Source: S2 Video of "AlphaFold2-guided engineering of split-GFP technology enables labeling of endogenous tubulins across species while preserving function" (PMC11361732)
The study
The authors design a way to label tubulin made from its own gene. A short piece of split GFP (GFP11, flanked by linkers; "GFP11-i") is inserted into an internal loop of the protein and fluoresces when it binds the rest of GFP (GFP1-10), expressed separately. They test how this and conventional GFP tags affect tubulin function.

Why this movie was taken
It shows a C. elegans embryo, starting as a single-cell zygote, in which all endogenous beta-tubulin TBB-2 carries GFP11-i and GFP1-10 is supplied by a germline gene (glh-1::T2A::gfp1-10). The other early-embryo beta-tubulin, TBB-1, is depleted by RNAi. A companion movie shows TBB-2 with GFP at its N-terminus. One panel, one channel: TBB-2 fluorescence, apparently in inverted grey (darker means more signal). Spinning-disk confocal, z-projected, one frame every 30 s for 25 min; printed clock, 0 min = onset of prometaphase in the zygote. No scale bar in the frames.

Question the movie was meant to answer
How do microtubules and the embryo behave over this period when TBB-2 carries this internal tag and TBB-1 is depleted?

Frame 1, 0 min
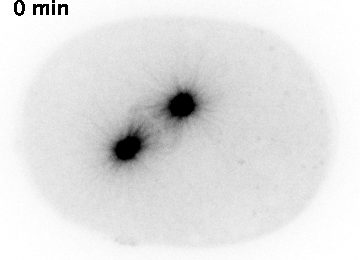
The one-cell *C. elegans* zygote is beginning to build its first mitotic spindle. Two centrosomes, whose pericentriolar material concentrates tubulin and nucleates microtubules, organise this array: microtubules growing inward capture chromosomes, while astral microtubules reach toward the cortex, where dynein-based pulling is known to centre, rotate and later displace the spindle posteriorly, making the first division unequal. Each microtubule is assembled from alpha/beta-tubulin dimers. With TBB-1 depleted, the embryo must rely largely on TBB-2, all of it carrying GFP11-i, so spindle assembly, positioning and division timing test whether the tagged protein works. The signal reports both polymer and free dimer wherever GFP1-10 has bound.

At prometaphase onset, tagged TBB-2 is already heavily concentrated at two well-separated centrosomes, each radiating short, fine astral fibres, so it clearly reaches centrosomes and apparently polymerises. Faint curved fibres skirt the region between them, probably around the former pronuclei as their envelopes become permeable; no compact spindle has formed. The diffuse cytoplasmic signal is probably mostly unpolymerised dimer. The centrosome axis is still oblique to the embryo's long axis and lies off-centre, so alignment is incomplete. Which end is posterior cannot be read from this frame alone, and a defect cannot yet be judged.

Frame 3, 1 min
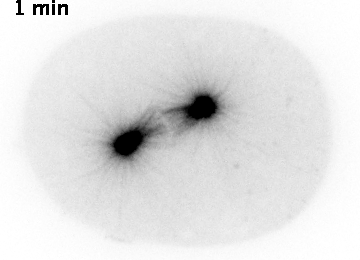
The zygote is turning two asters into a spindle while swinging it toward the long axis. The centrosomes move about a fifth farther apart and their axis rotates by just over ten degrees, mostly in the second half of the minute. One centrosome does nearly all the travelling, bringing the midpoint closer to the cell's centre. Dynein pulling on astral microtubules from the cortex or cytoplasm probably drives the turn; outward sliding of overlapping microtubules may add to the separation.

Tagged TBB-2 now forms thicker bundles projecting inward from both centrosomes, converging on a paler, irregular gap that probably holds the chromosomes. Microtubules are likely capturing kinetochores there as the nuclear envelopes become permeable, but chromosomes are unlabelled, so attachment is inferred. Astral fibres are also more distinct and some reach farther into the cytoplasm. The tagged tubulin thus supports early spindle assembly and rotation here, although alignment is still incomplete.

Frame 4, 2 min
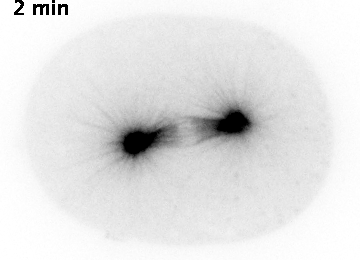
The zygote has turned its two asters into a recognisable bipolar spindle. Tagged TBB-2 fills two opposing half-spindles, with fibre bundles fanning from each pole to a narrow, paler band lying across the axis. The chromosomes have probably congressed to a plate there, displacing microtubules, so late prometaphase or metaphase is likely. Fainter fibres skirt or cross the band. With chromosomes unlabelled, the very start of anaphase cannot be excluded.

The poles separate by about another fifth, and the axis turns roughly 14° further, leaving only a slight tilt. One centrosome again does most of the travelling, but the other now follows in the same direction, carrying the spindle's midpoint to the cell centre or just beyond it. Dynein pulling on astral microtubules probably drives this. The shift could be the end of centring or the first posterior displacement; later frames must decide. Tagged TBB-2 thus supports bipolar assembly and near-complete alignment with TBB-1 depleted.

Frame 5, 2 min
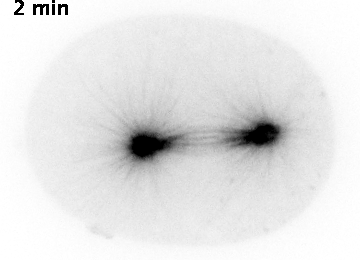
The zygote has entered anaphase and is pulling its spindle apart. In about 30 s, the half-spindles of tagged TBB-2 have drawn away from each other, and the narrow pale band between them has opened into a long gap spanned by a few thin, nearly parallel fibres. This is probably the early central spindle, with sister chromatids moving poleward at the edges of the gap, although they are unlabelled.

The poles separate by another fifth, and the axis turns about 7° closer to the long axis. The leading centrosome moves several times farther than the trailing one, which follows in the same direction, so the spindle midpoint is now clearly past the cell centre. This supports displacement over simple centring and suggests that the leading end is posterior, where cortical dynein (recruited by GPR-1/2 and LIN-5) is known to pull harder. Tagged TBB-2 therefore supports anaphase elongation and an off-centre spindle with TBB-1 depleted.

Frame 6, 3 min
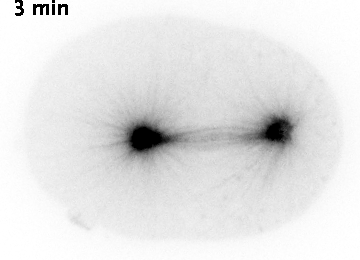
The zygote is in mid to late anaphase, still stretching its spindle but more slowly. The poles separate by about 12%, against a fifth in each of the last two intervals. The leading centrosome makes nearly all of the lengthwise movement, while the other holds its distance from its end of the cell, so the spindle stays clearly off-centre. The thick bundles inside the leading pole have shortened, probably as kinetochore microtubules depolymerise and chromatids near the poles. The central spindle is now a continuous, slightly bowed band.

The two centrosomes now differ. The leading one has lost tagged TBB-2 from its cortex-facing side, leaving a flattened, ragged outer edge, while the other stays compact and rounded. In other work, the posterior centrosome flattens and is pulled apart by cortical forces in late anaphase, which strengthens the posterior assignment. The cell outline flattens slightly on one side over the central spindle; this may precede furrowing, but no furrow is established.

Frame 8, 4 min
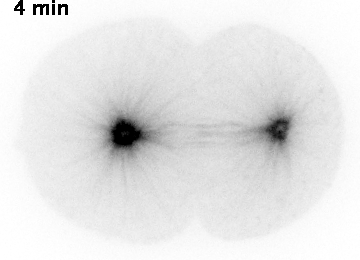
The zygote has moved from late anaphase into cytokinesis. An equatorial furrow appears first where the outline had flattened, then on the opposite side, and the gap between the two tips is now about four-fifths of the cell's width. Actomyosin, activated by RhoA in response to signals from the asters and central spindle, is the known driver, though unlabelled here. The furrow cuts near the off-centre spindle's midpoint, setting up a larger presumptive anterior cell (AB) and a smaller posterior one (P1).

The poles separate by nearly another fifth over the minute, but the anterior centrosome now does nearly all the travelling, probably pulled by its own asters, while the posterior one holds position. The central spindle resolves into several thin, spread-out bundles, probably overlapping antiparallel microtubules; paler zones near the poles probably hold chromatids. The posterior centrosome becomes fainter and hollow, and a pale core starts appearing in the anterior one, consistent with mitotic centrosome disassembly. Tagged TBB-2 thus supports furrow positioning and an unequal cleavage, still incomplete.

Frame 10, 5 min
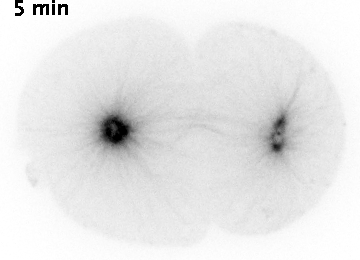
The zygote is in late anaphase to telophase, and its posterior centrosome is now coming apart. Tagged TBB-2 there goes from a hollow wedge to a thin bar across the spindle axis, densest at its two ends, with a fibre bundle running from one end toward the cortex. Cortical dynein is probably pulling the weakening pericentriolar material apart and may be separating the centrioles. The anterior centrosome stays rounder, but its pale core has widened into a ring, so it seems to follow later and more gently. It accounts for nearly all of a further 7% pole separation.

The central spindle bundles first bow outward, then fade to faint, arched strands, probably as they buckle or depolymerise around re-forming nuclei; no compact midbody is visible. One furrow tip deepens slightly, while the opposite notch becomes shallower and shifts posteriorly. Daughter membranes pressed together could hide deeper ingression, so neither completed cytokinesis nor furrow regression can be concluded.

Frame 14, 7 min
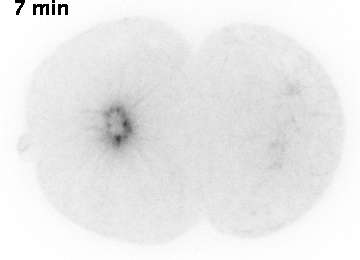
The embryo is leaving mitosis and dismantling its spindle, with the posterior half ahead. The posterior centrosome's bar of tagged TBB-2 resolves into two foci, each with short fibres. They roughly double their distance across the spindle axis, then fade to faint patches within about a minute. Cortical pulling is probably dispersing pericentriolar material, which in other work weakens from anaphase onset as PLK-1 is inactivated, a change that needs the phosphatase PP2A (PMC7147112); the foci may mark separated centrioles. The anterior centrosome follows: its ring widens, elongates across the axis, then thins into dimming puncta that still hold an aster. Cytoplasmic signal persists, so bleaching alone cannot explain this local loss.

The central spindle strands vanish and the poles stop separating, so elongation is over. The shallower furrow notch deepens again, and two unequal lobes, presumptive AB and P1, remain distinct. This weakens the case for furrow regression, although neither a dividing membrane nor a midbody is resolved to prove cytokinesis complete.

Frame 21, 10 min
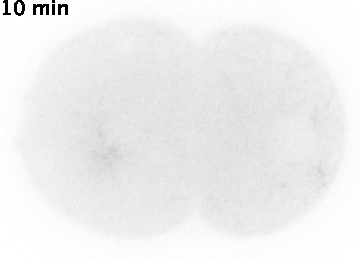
The embryo has completed mitotic exit, and both presumptive daughters are in interphase. Round zones that exclude tagged TBB-2 appear beside each dismantling centrosome and enlarge by about 8 min, almost certainly nuclei whose re-formed envelopes keep tubulin out as they import protein and swell. One nucleus per lobe strengthens the case for a two-cell embryo, although the dividing membrane remains unresolved.

The anterior ring collapses within about a minute into a single focus, which nearly vanishes by 9 min. Cytoplasmic signal persists, so TBB-2 has mostly left centrosomes rather than disappeared. By 10 min, sparse fibres have returned: a small aster with a fainter neighbour in AB, and two small, separated fibre clusters between the P1 nucleus and posterior cortex. These are probably duplicated centrosomes starting to nucleate again. The P1 nucleus has also shifted posteriorly, perhaps drawn by dynein toward its centrosomes. Tagged TBB-2 therefore permits spindle disassembly and interphase re-entry; the next mitosis remains to be tested.

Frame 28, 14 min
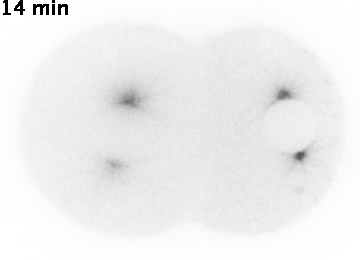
Both daughters are preparing for the next mitosis, with AB ahead of P1. Tagged TBB-2 gathers strongly at an AB centrosome by about 11 min, whereas P1's pair becomes compact and bright only at 12 to 14 min. This is probably centrosome maturation, as PLK-1 drives pericentriolar material and γ-tubulin recruitment. In other work, AB leads because it inherits more PLK-1 and checkpoint activity delays P1. Individual foci fade and return within 30 s, probably by drifting out of the imaged depth, so AB's unequal pair need not reflect unequal maturation.

P1's nucleus swells and still excludes tubulin sharply, so its envelope is intact. Its centrosomes have moved from its posterior side to opposite flanks, fibres hugging the envelope, probably via dynein. AB's nucleus has lost its clear outline, suggesting early envelope breakdown, or a shift in depth. Both axes remain roughly transverse; P1's tilts about 15°, perhaps starting the rotation known to align it lengthwise. This asynchrony further supports two separate cells, with tagged TBB-2 supporting a second round of aster assembly.

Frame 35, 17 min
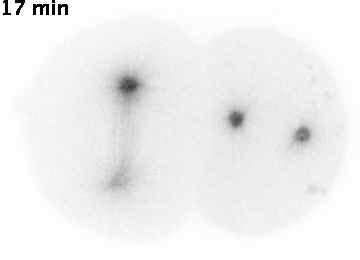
AB has built its second spindle and pulled it apart, while P1 has turned its centrosome pair and is only now entering mitosis. AB's poles first draw together by nearly 30%, with fibres filling and curving around the space between them by 15 min, probably as the nucleus gives way and kinetochores are captured. By 16 min the half-spindles flank a narrow pale band, probably the metaphase plate. In the next 30 s this opens into a longer gap spanned by thin fibres, so anaphase begins at about 16 to 16.5 min. The poles reach roughly twice their minimum separation as the central spindle strands fade. One pole stays weaker, probably lying deeper. No AB furrow is visible.

P1's axis rotates about 60°, fastest in the first minute, ending near the long axis. The nucleus shifts centreward as one centrosome approaches AB, probably through dynein pulling astral microtubules anchored near the AB-P1 contact, as other work suggests. Its tubulin-excluding zone disappears in the last 30 s, indicating envelope permeabilisation. Transverse AB and lengthwise P1 axes, a few minutes out of step, match the normal pattern, so tagged TBB-2 supports both.

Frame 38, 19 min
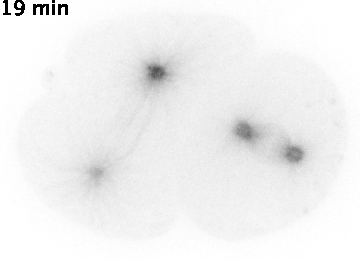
AB is elongating its anaphase spindle and beginning to cleave while the embryo leaves its simple two-lobed arrangement. AB's poles separate by another fifth and the axis skews about 23°, one pole swinging toward P1 and the other anteriorly. The posterior-moving lobe slides over P1. Confinement of the lengthening spindle by the eggshell could turn it, but in other work counter-rotating actomyosin flows in AB's two halves drive the skew (PMC7394549); neither is visible here. The posterior daughter, ABp, marks the dorsal side, and this lobe is probably the future ABp. An indentation appears on AB's anterior side by 19 min, probably a one-sided furrow, and the thin central spindle strands bend. Full cleavage is not shown.

P1's poles draw together by about a third in the first minute, then separate slightly. Tagged TBB-2 fibres fan inward and curve around a broad pale centre, so P1 is probably in prometaphase, with chromosomes still gathering. Its spindle shifts ventrally, away from the advancing AB lobe, and tilts about 11°, undoing part of its earlier rotation. Tagged TBB-2 thus supports both spindles, with P1 trailing AB by 3 to 3.5 min.

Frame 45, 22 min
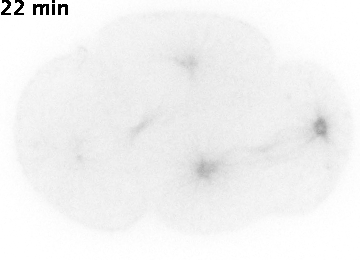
P1 carries its spindle from prometaphase through anaphase while AB finishes dividing. P1's half-spindles lengthen around a narrowing pale band, probably the forming plate, then part within 30 s at about 20 min. Its poles reach about 2.4 times their starting separation, slowing in the last minute. Thin central spindle bundles remain between them and bow by 22 min. The posterior centrosome becomes a hollow ring stretched across the axis, while its partner turns diffuse; both are probably starting to disassemble. A shallow ventral notch nearer the posterior end suggests a furrow separating a larger EMS from a smaller P2, but cleavage is incomplete.

In AB, tagged TBB-2 fades from both poles, and a round zone excluding it appears beside ABp's pole by 20 to 21 min, probably a re-forming nucleus. Loose midzone strands gather into one short, dense bundle, probably compressed by the furrow into a forming midbody. ABa and ABp now form distinct lobes, with ABp farther over P1.

P1's axis swings about 45°, with one brief reversal, taking its anterior pole ventrally, as expected for a rhomboid four-cell embryo; ABp's push probably contributes. Tagged TBB-2 thus supports both second-cycle anaphases.

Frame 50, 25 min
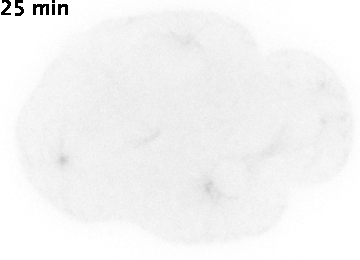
P1 is finishing its unequal division, bringing the embryo to a four-lobed, rhomboid arrangement. The ventral furrow deepens quickly, and EMS and a smaller P2 bulge apart. Central spindle fibres narrow into a waist by 24 min, probably squeezed by the furrow, and remain as a short, fainter bundle splayed at its ends. The poles separate by only about another tenth. The axis swings about 15° in the first minute or so, carrying EMS's pole ventrally, then stops.

P2's centrosome again comes apart first: its ring opens and splits into faint, separated foci. In EMS, a round, fibre-edged zone that excludes tagged TBB-2, probably the re-forming nucleus, appears by 23 min beside a still compact centrosome, which breaks up only from about 24 min. This repeats the zygote's posterior-first disassembly.

AB's daughters are further along. Their midzone bundle shrinks to a faint, bent remnant, probably a midbody, while ABa regains a compact TBB-2 focus, suggesting renewed nucleation. Tagged TBB-2, with TBB-1 depleted, thus supports two rounds of spindle assembly, positioning and disassembly, though final abscission and later viability are not shown.

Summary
The embryo uses centrosome-nucleated microtubules, here built largely from tagged TBB-2, to assemble, position and stretch each spindle. In the zygote, two asters, oblique at 0 min, form an aligned bipolar spindle by about 2 min. Anaphase follows within 30 s, with the spindle displaced posteriorly, probably by cortical dynein. Cleavage begins by 4 min and yields a larger AB and smaller P1. The posterior centrosome widens, splits and fades by 7 min; the anterior one opens into a ring and nearly vanishes by 9 min. Round zones excluding tubulin, almost certainly nuclei, appear by 8 min. Centrosomes re-form asters from 10 min. AB divides first, with a transverse spindle entering anaphase at about 16 to 16.5 min. P1 rotates its centrosomes lengthwise by 17 min and enters anaphase at about 20 min, some 3.5 min behind AB. As the cells divide, ABp slides over P1, and EMS and a smaller P2 bulge apart. By 25 min the embryo has four lobes in a rhomboid arrangement.

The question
With TBB-2 internally tagged and TBB-1 depleted, microtubules form asters, bipolar spindles and central spindles, disassemble, and re-form a cycle later. The embryo keeps its unequal first division, AB-before-P1 order and perpendicular second-cycle axes. The movie answers clearly for visible behaviour: 0–4 min show first spindle assembly, displacement and cleavage onset; 7–10 min disassembly and renewed nucleation; 14–25 min the second divisions. The companion movie, with GFP on TBB-2's N-terminus and the same depletion, looks very different: a short spindle stays at one end and turns transverse, several tubulin-excluding zones appear in one lobe, the cell's constriction relaxes, and no four-cell embryo forms. So the internal tag supports division where that N-terminal fusion does not, at least in the one embryo shown for each. Whether function is fully normal is answered only partly: there is no untagged control or proof of depletion in the movie, and 30 s sampling cannot measure microtubule growth. Final abscission and hatching are not shown.

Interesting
1. The zygote's centrosome axis is still about 38° oblique, and its midpoint anterior of centre, at prometaphase onset. A companion embryo with the same tag, not described as TBB-1-depleted, is also oblique while its nucleus is intact, but nearly aligned a minute later in prometaphase. Rotation may be slightly late here, or this may be normal variation. Low confidence. Test: measure the angle at envelope breakdown in untagged embryos with and without TBB-1 depletion.

2. Posterior centrosomes come apart first in both the zygote and P1. In other work, posterior pericentriolar material also disassembles faster in the zygote, and depleting GPR-1/2 slows only the posterior one (PMC5829501). Stronger posterior cortical pulling could therefore explain P1 too. The order is clear here; the cause in P1 is moderately likely. Test: image SPD-5 and centrioles in P1 after partial GPR-1/2 depletion.

3. Second-cycle centrosomes hold a smaller area of dense TBB-2 at matched stages: in prometaphase, AB's brighter one covers about 60% and P1's about 40% of the zygote's. Scaling with cell size or dwindling component supply could contribute. The zygote's signal is clipped at its brightest, so relative TBB-2 density cannot be compared. Moderate confidence for size. Test: compare γ-tubulin with TBB-2 at matched stages without clipping.

4. P1 trails AB by about 3.5 min at both envelope permeabilisation and anaphase onset, against about 2 min in other work (PMC7859328) and roughly 2 min in the companion embryo. Reduced tubulin supply, imaging stress or temperature could lengthen P1's delay. Low confidence from one embryo. Test: time both events in many embryos with and without TBB-1 depletion at one temperature.

